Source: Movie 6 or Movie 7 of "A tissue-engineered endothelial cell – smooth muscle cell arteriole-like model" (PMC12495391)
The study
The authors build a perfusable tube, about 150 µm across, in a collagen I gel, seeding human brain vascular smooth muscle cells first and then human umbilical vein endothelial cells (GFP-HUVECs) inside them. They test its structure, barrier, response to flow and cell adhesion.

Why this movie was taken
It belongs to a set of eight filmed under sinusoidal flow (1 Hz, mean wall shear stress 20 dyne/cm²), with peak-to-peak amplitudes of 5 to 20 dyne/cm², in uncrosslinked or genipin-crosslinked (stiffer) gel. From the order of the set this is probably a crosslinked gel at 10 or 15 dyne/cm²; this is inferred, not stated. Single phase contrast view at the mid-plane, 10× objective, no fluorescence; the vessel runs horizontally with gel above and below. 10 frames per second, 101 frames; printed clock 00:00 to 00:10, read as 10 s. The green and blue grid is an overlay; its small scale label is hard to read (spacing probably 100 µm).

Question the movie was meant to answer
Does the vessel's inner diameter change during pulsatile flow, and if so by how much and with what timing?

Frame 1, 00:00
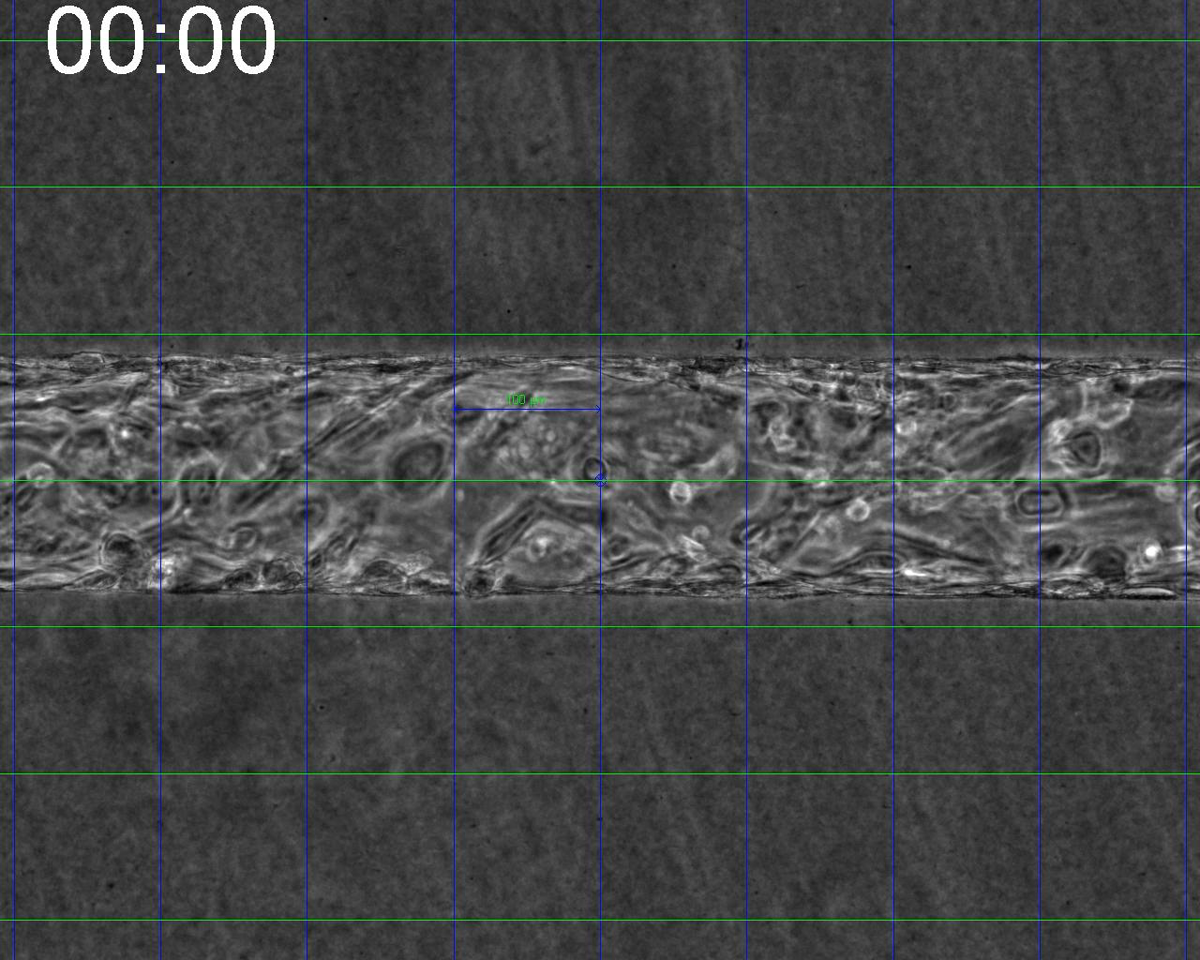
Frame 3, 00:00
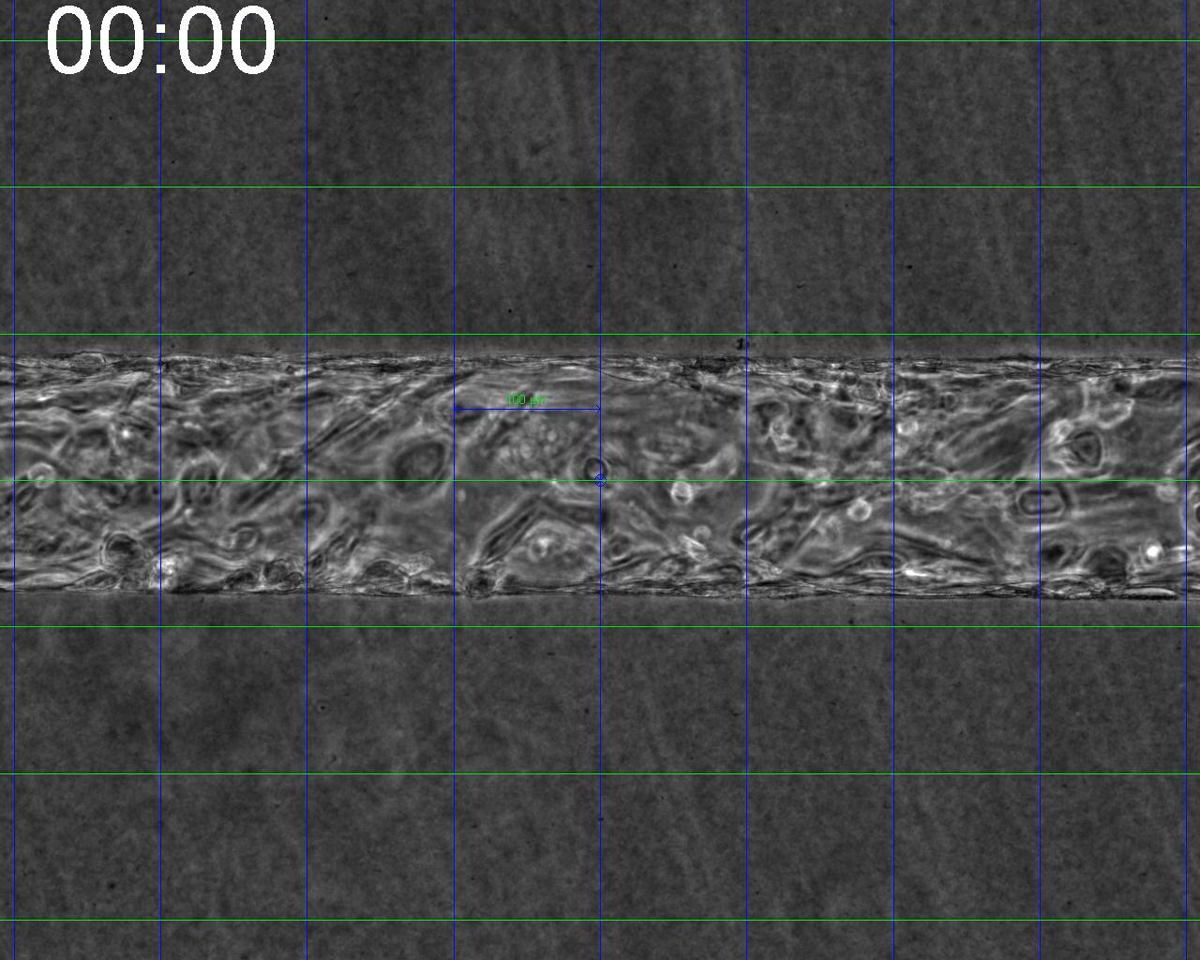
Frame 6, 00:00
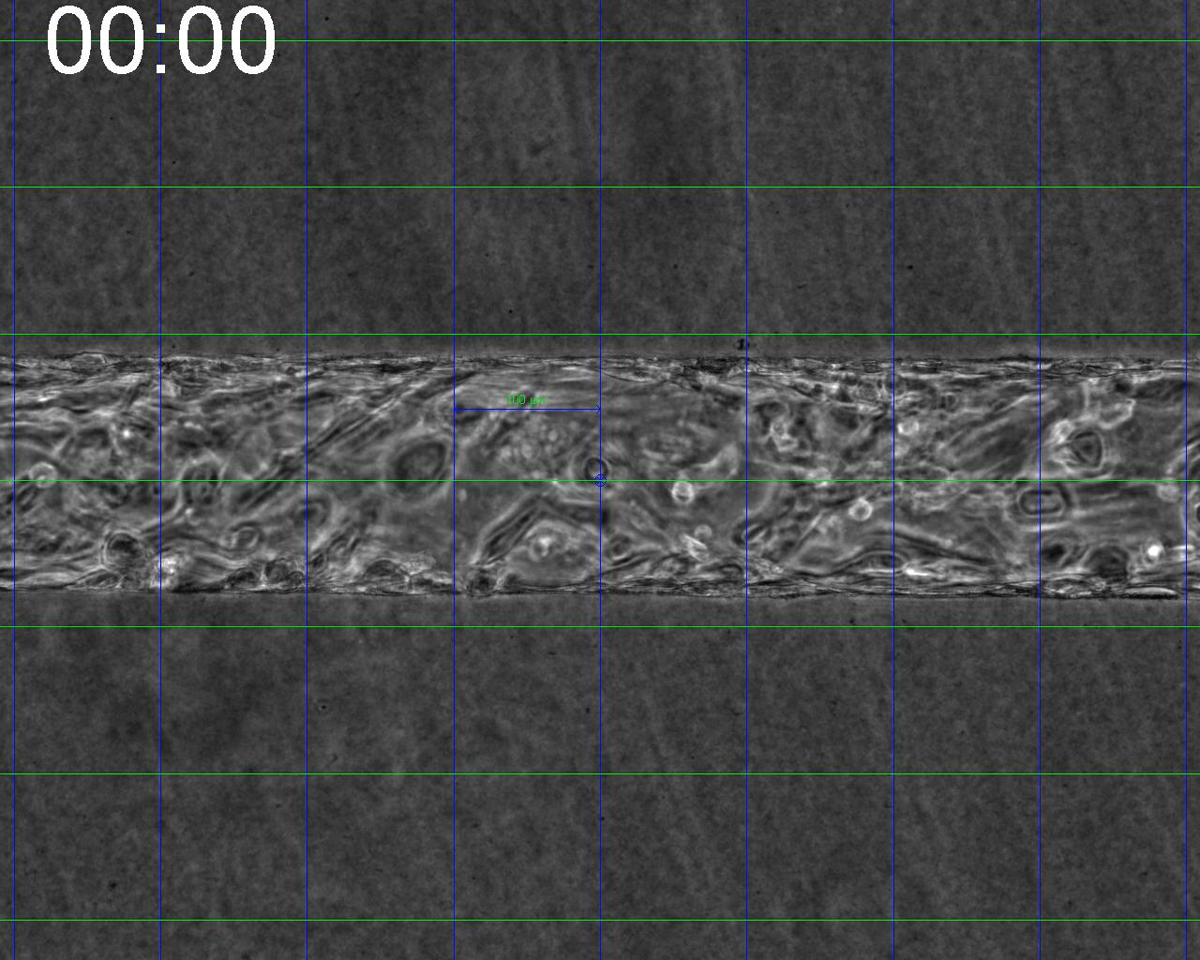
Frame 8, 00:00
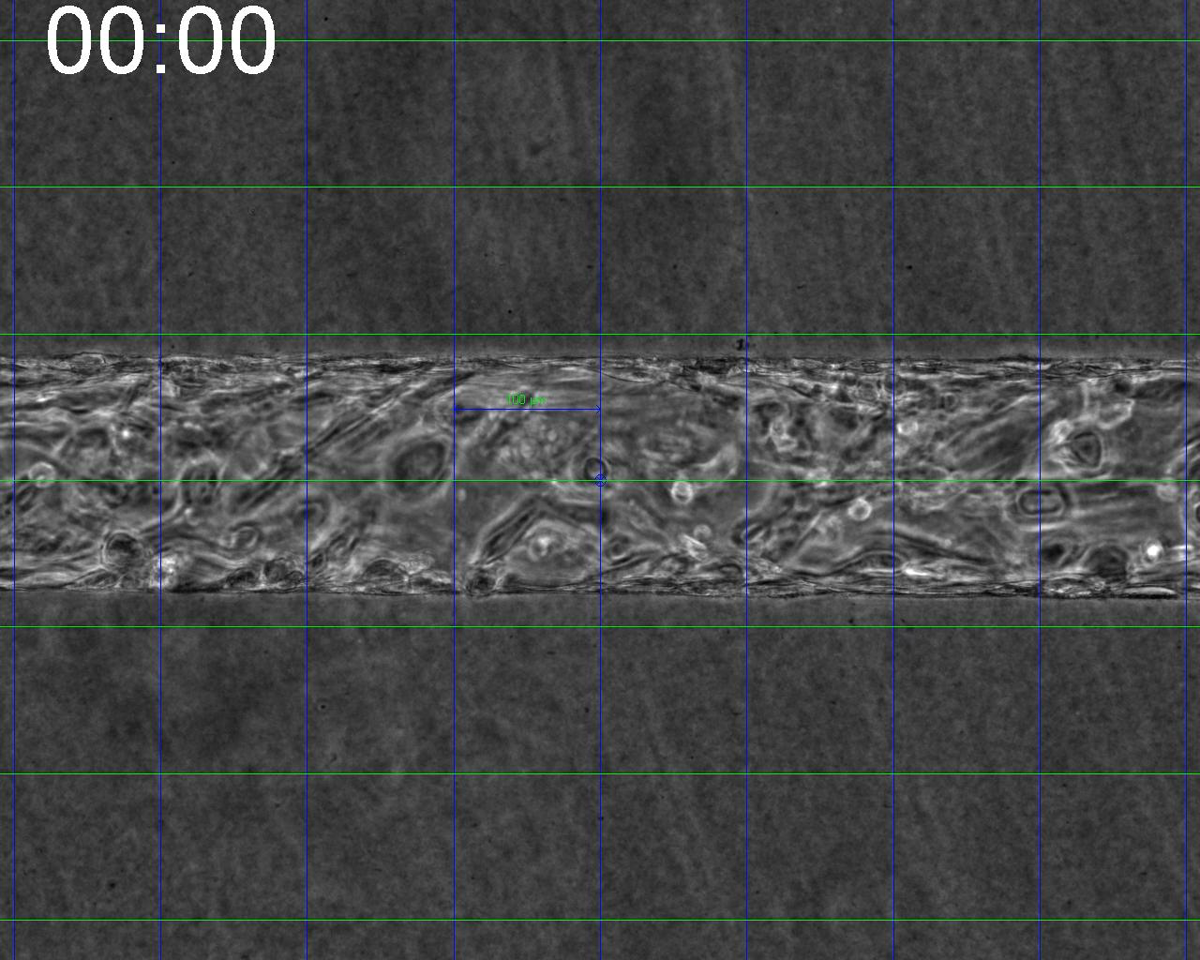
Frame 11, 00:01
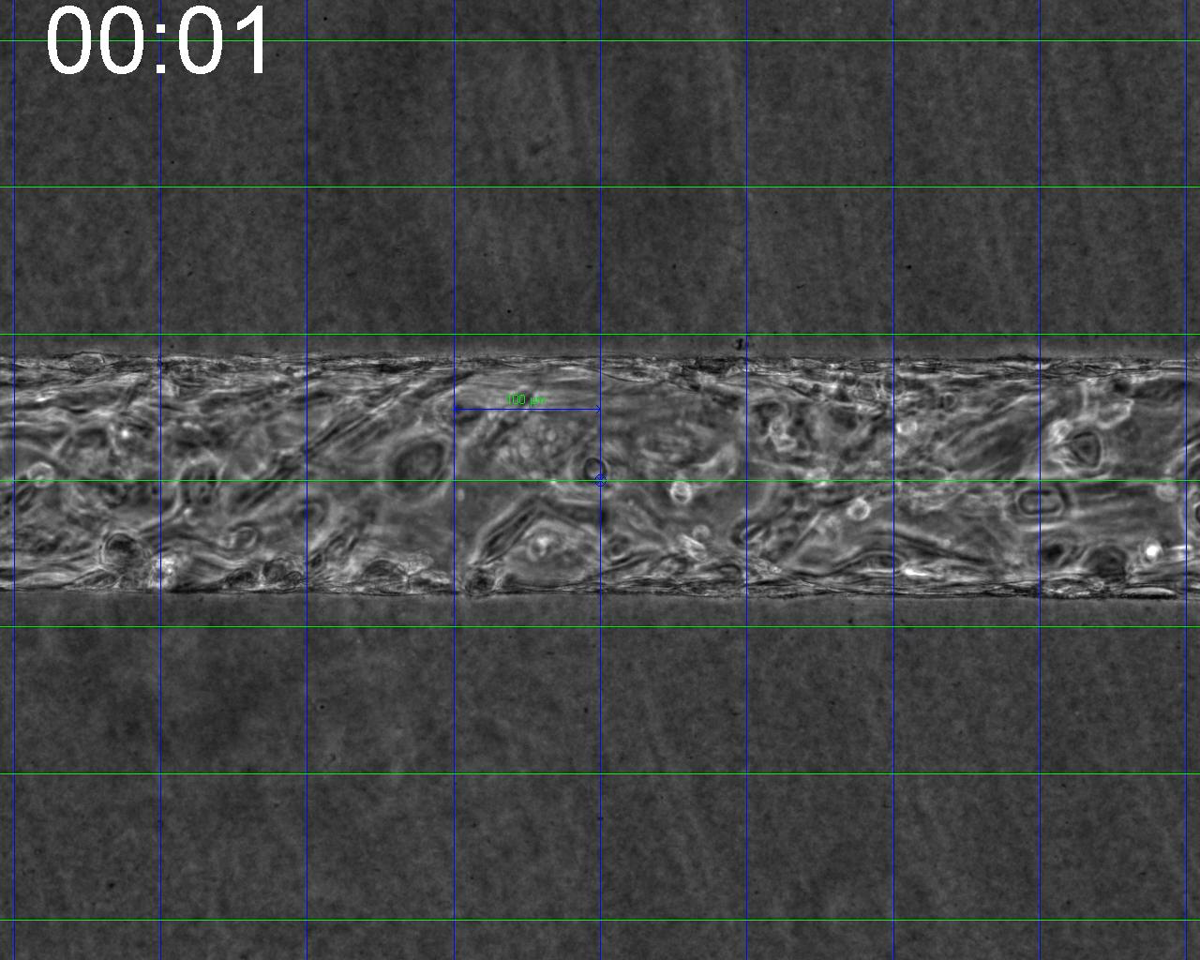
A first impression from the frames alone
One rounded cell drifts one way through ten beats: slip, per-beat ratchet, or a growing bleb. Frames and earlier tracking: this body shifts about 2.6 µm relative to the wall in 10 s, without reversal, while other rounded bodies stay fixed; neighbours shift much less in the same direction. In the kymograph its 1 Hz flicker gives way to a steadily bright band after about frame 70, and in late close-ups it looks a little more compact and brighter, so its shape or optical thickness may be changing as well as its position. Established knowledge: about 0.3 µm/s is fast for endothelial crawling, but is in the range for bleb expansion and for slipping of a weakly attached cell. Inference: the mean drift is about 0.26 µm per beat, so a ratchet in which drag moves the cell only in the high-shear part of each cycle is also possible. The smaller movement of its neighbours hints at local pulling or a deforming patch rather than a free particle.

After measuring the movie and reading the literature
A small round body glides across the vessel wall
In one pulsing artificial vessel, one small round body, probably a cell, glides across the wall at about 15 µm per minute, and a similar body is seen further along the same line in one other movie of that vessel; what drives it is unknown.

What is missing comes first: the body's identity, the flow direction and the time between movies are unknown, so the cause of the movement is untested.

The drift itself is real, for 1 body in this movie. It is a bright ring roughly 10-14 µm wide, touching a triangular cell. The whole wall rocks about 1 µm along the vessel at 1 Hz and the body rocks with it. With that subtracted, it moves left and down by 2.5 µm in 10 s, 0.25 µm/s, 32 degrees off the vessel axis. Of 13 other features, 12 stay within 0.16 µm along that line; the adjoining loop moves 0.42. The tracker recovers known shifts to 0.005 px, and the dense map has a median of 0.05 µm, so shared drift is excluded. Rear and front edges both advance, by 2.1-3.4 µm. A bleb with a fixed base would not do this, though a detaching lobe could. The kymograph's change of flicker is most simply the ring sliding through a fixed line.

Of three other tracked movies of this vessel, one, s008, has a similar ring, about 43 µm away on a 33 degree line, moving at 0.23 µm/s. One travelling body is the simplest inference, at about 0.65. Against it, the ring in s008 is larger (13.0 against 10.2 µm), the two do not match as templates, and in s008 the heading turns from 52 to 15 degrees. A streak ahead of it also moves by 1.07 µm.

Crawling and passive slip cannot be separated. The oblique path favours crawling, unless grooves steer the body; turning toward the axis while speeding up fits slip. The per-beat ratchet is undecided: stepped motion injected at four sites gives 0.15-0.17 µm of 1 Hz signal, smooth motion under 0.01. The body shows 0.15 here and 0.03 in s008, but the choice of wall reference alone spreads this from 0.09 to 0.34.

The paper plots only diameter for these movies, and no moving cells are described in the passages read. The nearest result opened is PMC3182247: rounded stem cells crawling on endothelium under flow, much more slowly. Monocytes crawl at about 1-10 µm/min (PMC8485030); cells in a sheet move about 100 times more slowly than this body (PMC5543552). What is left as new is small: one body, one vessel. A continuous recording with GFP and a marked flow direction would settle what it is.

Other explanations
1. Stage, focus or shared wall drift: excluded by the dense map. 2. Bleb or protrusion of the triangular cell: rear edge moves 2.4-3.1 µm, against a fixed-base bleb. But in this movie the ring touches that cell's bright margin, a plain ring template scores only 0.43 there and does not place it among the five best rings, and the front widens about 1 µm; a moving, detaching or shed lobe remains possible, 0.15. 3. Per-beat ratchet: undecided. Injected bodies: stepped motion gives 0.15-0.17 µm of 1 Hz residual, smooth gives 0.002-0.009 at 4 of 4 sites, so tracking could see it. The real body gives 0.15 in this movie, which is the stepped value, and 0.03 in s008, which is not; but changing the wall reference gives 0.09-0.34 and fixed wall features give 0.01-0.46. The limit is unequal pulsing of the wall by depth. About 0.15. 4. Pulled or deforming patch: the loop moves 0.5-0.8 µm left in this movie; in s008 a streak ahead of the ring (x972 y471) moves 1.07 µm the same way. Could be a leading process, a tether or pushed wall. Parts of this area shift 0.4-0.8 µm in s005 and s006 with no such body. 5. Two different bodies in s007 and s008: 0.35. 6. Debris: possible.

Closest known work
Nearest, opened: PMC3182247, mesenchymal stem cells stay rounded and phase bright while moving about 20 µm over endothelium under flow, with or against it. Same: rounded cell moving laterally on endothelium under shear. Differs: added cells on TNF-treated endothelium, far slower (filmed over 2 h). Left as new: only that one body of unknown identity does so, faster, in a two-layer vessel under pulsatile flow. PMC8485030, opened: patrolling monocytes crawl at about 1-10 µm/min, in small vessels independent of flow direction; here about 15 µm/min. PMC5543552, opened: cells in brain endothelial-like monolayers move 0.1-0.2 µm/min; contraction and detachment of dying cells noted. PMC12784968, opened: KRAS-mutant endothelial cells round up and bleb, with amoeboid-like behaviour; control spheroids do not. PMC3603207, opened: no usable speed in the passages found. PMC4328143: abstract only.

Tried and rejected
Fixed-base bleb (rear edge moves). Shared drift. A constant heading, which I first assumed: false in s008, where it turns from 52 to 15 degrees. Template search to prove identity between movies or find the body in s005 and s006: failed; best scores fall on other structures, and it cannot prove absence either, since the s007 template scores 0.66-0.70 on the triangular cell's margin in movies without a visible ring there. Back-extrapolated site in s006 (x1113 y397): no match (0.24-0.41). Ratchet test: undecided. Optical thickening: brightness +5% here, -5% in s008. Other moving features as flow indicator: they go both left and right. Low-contrast patch moving about 3 µm in s006 at x244 y455: not interpreted.

